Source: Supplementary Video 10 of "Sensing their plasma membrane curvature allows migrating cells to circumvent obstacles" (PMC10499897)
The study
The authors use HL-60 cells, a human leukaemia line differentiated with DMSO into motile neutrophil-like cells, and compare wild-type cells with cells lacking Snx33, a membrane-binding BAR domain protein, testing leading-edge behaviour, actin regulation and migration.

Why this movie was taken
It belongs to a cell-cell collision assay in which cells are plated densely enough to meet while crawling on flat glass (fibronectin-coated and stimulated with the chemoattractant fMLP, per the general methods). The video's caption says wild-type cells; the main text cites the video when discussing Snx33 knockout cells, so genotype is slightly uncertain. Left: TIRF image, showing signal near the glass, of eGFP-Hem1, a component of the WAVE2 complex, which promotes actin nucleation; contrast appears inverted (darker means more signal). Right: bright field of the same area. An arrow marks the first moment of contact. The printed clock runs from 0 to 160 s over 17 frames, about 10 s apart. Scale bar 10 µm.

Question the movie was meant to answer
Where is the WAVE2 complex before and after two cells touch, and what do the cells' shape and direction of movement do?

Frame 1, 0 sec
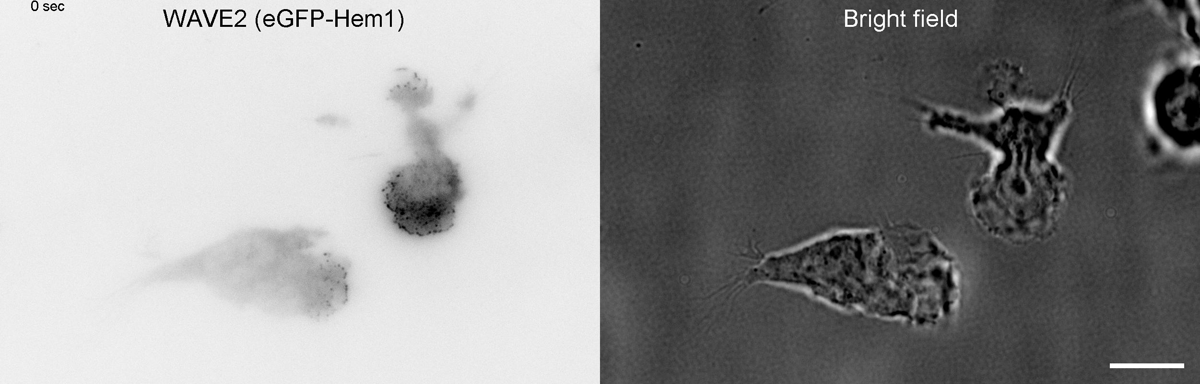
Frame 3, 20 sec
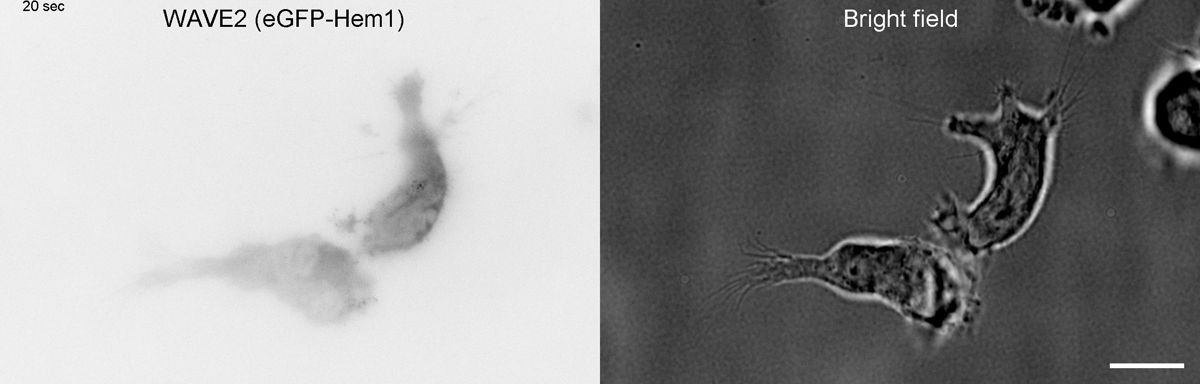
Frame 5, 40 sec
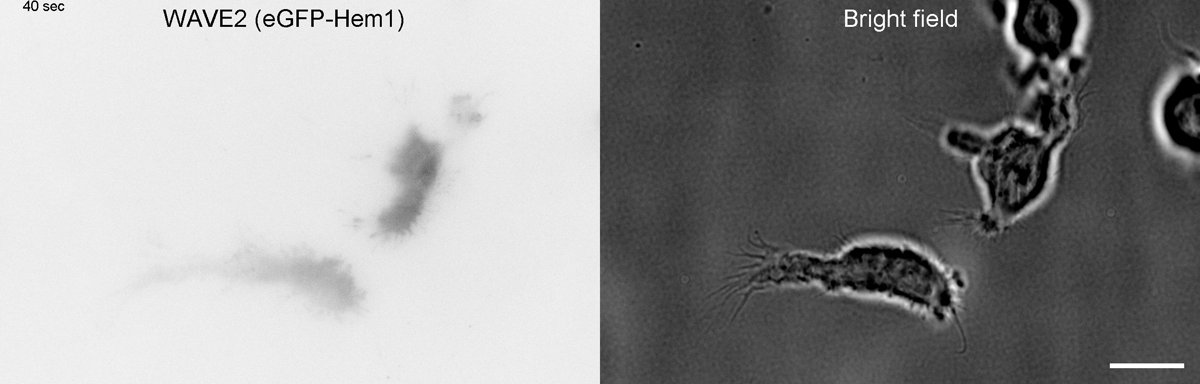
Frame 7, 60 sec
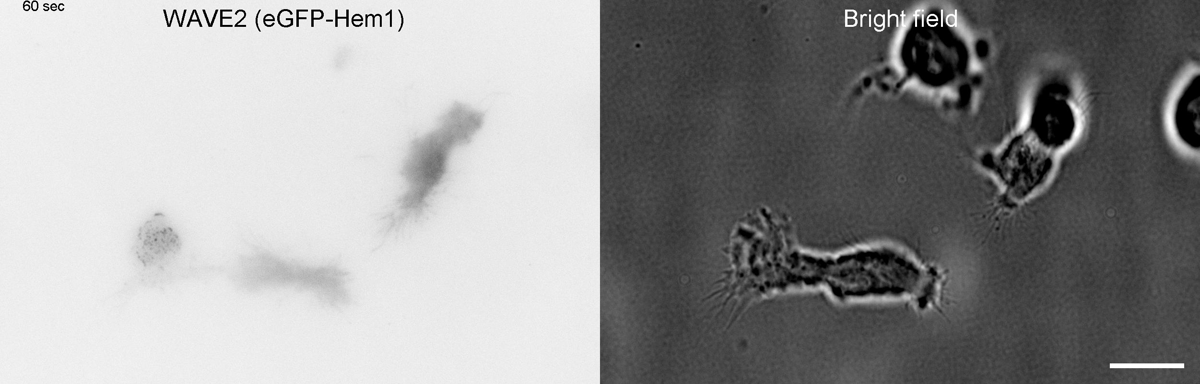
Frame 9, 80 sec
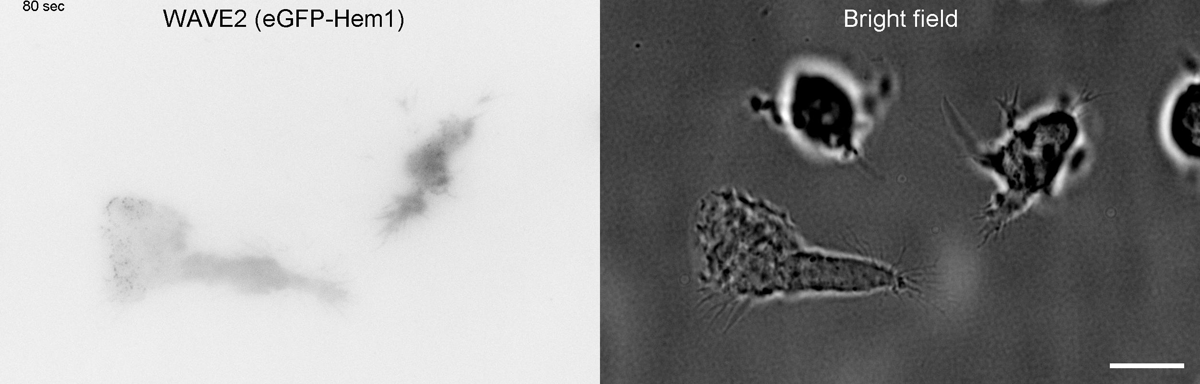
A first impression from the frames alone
Each lamella that forms after the collision grows from membrane already carrying retraction fibres. Seen: the larger cell's second front spreads from the tail tip that had fanned-out fibres from 0 s. Its third sheet (140 s) appears at the flank fibre bundle visible at 110-130 s. The upper cell's 120 s front arises where faint fibres had persisted on the glass since its small far protrusion withdrew. Late faint puncta at 160 s also lie in the larger cell's fibre-anchored process. The notes treat fibres as drag or anchorage, but they could also be seeding sites. Established: in other HL-60 work, WAVE complex favours saddle-curved membrane, and fibre roots have such necks. Inference: old fibres may hold adhesion, curvature or membrane that makes front restart easier. Fibres are not sufficient, because both collided fronts also leave fibres and do not regrow promptly.

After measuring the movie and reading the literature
New cell fronts overlap old anchoring fibres
After two crawling neutrophil-like cells collide, all three new sheets in this one movie spread over stretches of edge tied to the glass by thin fibres, but so much of the edge carries fibres that nothing shows the fibres choose the site.

First, what could not be shown. Whether fibres choose the site of a new front needs many collisions with randomized positions, or fibres cut or adhesion lowered. None of that exists here. The one test that could be run, rotating the new WAVE2 puncta along the cell edge, gave no reliable excess at fibre roots: 1 of 4 events at p<0.05 at the tightest distance, 0 of 4 at wider ones. The root detector is imperfect, so this is not disproof either.

The geometry the first reader described is largely there. When the cells touch, both lose their fronts and shrink, leaving thin fibres on the glass around much of their edge. All 3 of 3 new sheets, in two cells, overlap such an edge. In the larger cell, a faint attached patch on the upper side of the tail is visible from 0 s; at 50 s the brightest puncta appear 0.9-1.4 µm from it, and a sheet follows. In the upper cell, a small lamella withdraws by 40 s; weak puncta recur on its remnant at 80-110 s, and the lasting front starts 1.7-4.0 µm away. Only 1 of 5 of those front puncta is near a detected root. The larger cell's third sheet spreads over a fibre fan, with 7 of 12 puncta near roots. A brief patch at the upper cell's right-hand fan, 20-60 s, had been missed.

Silent sites count against seeding. The lower tail fan shows no puncta through 60 s. The side spike and both collided fronts never restart. Of six sites with WAVE2 signal at 0-10 s, 3 restarted and 3 did not. In five other movies fibre-bearing rears start no front, but none of those cells repolarizes, so they cannot test the idea.

The curvature mechanism is untested and looks weak: WAVE complex favours saddle-shaped necks in HL-60 cells, but the same paper reports it absent from filopodia-like tubules during migration.

The best reading is that fibres mark edge still attached to glass, where an adherent front is most able to start; this is inference. A narrower possibility, short-term memory at attached remnants, is not excluded. The source paper says WAVE2 moves to contact-free zones and a new edge forms, and its collision figure does not map start sites; Supplementary Fig. 15 was not available. Searches found no report of fronts restarting at retraction fibres in these cells, with limited coverage.

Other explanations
A. Local site memory: attached remnants of earlier protrusions restart more readily. About 20%. For: of six Hem1-positive sites from 0-10 s followed here, 3 restarted (larger cell's upper tail patch; upper cell's top lamella and right-hand fan). Against: 3 of 6 did not (left side spike, both collision fronts); one restart was brief; the count was made after the fact and without a perimeter control.
B. Fibre roots seed WAVE through curved necks. About 7%. For: HL-60 WAVE rings at saddle-curved necks (PMC8185649), in actin-depolymerised cells. Against: the same paper reports WAVE absent from filopodia-like tubules during migration; most fibres here carry no puncta; no root excess; curvature is not resolved.
C. Polarity only: new fronts form away from the contact, where a tail happens to have fibres. About 10%. For: the second front of the larger cell and lasting front of the upper cell are on far sides. Against: the lower-flank third sheet is not explained by it.
D. Image effects: TIRF contact appearing at the tail, halo hiding roots. About 3% for the sheets, which bright field also shows; serious for root counting.

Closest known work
Nearest: PMC8185649 (opened at passages). Same: WAVE complex in HL-60 cells, curved necks. Differs: does not, in the passages read, address where fronts restart, and reports WAVE absent from filopodia-like tubules. PMC4167701 (opened at passages). Same: lamellipodia advancing over thin adherent fibres. Differs: filopodia of spreading fibroblasts, adhesion maturation rather than start of a front. PMC8595366 (abstract a check, opened at passages): HL-60 front-rear reversal limited by myosin II at the rear; the passages returned were reference-list text with nothing on fibres. PMC10499897 (source, opened): relocation to contact-free zones. PMC6597755 and PMC4910015 (not opened, abstracts): retraction fibres in mitosis, not motility. Left as new, if real: restart of a front at attached remnants after a collision.

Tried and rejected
Two root detectors were discarded: one merged fibres with the body outline, the other labelled the halo as fibre (94-99% occupancy at 0.55 µm). The third requires radial ridges 5-12 px outside the edge; it marks the visible fans but misses some fibres and adds halo points, so the test is weak. The right-hand-fan event was picked by eye near fibres, which favours association, and still shows no excess. Puncta within an event are not independent. The puncta detector in a check found none for the 160 s process at its threshold (it compared 140 s with 150 s); a check at a lower threshold found weak ones at 150-160 s.

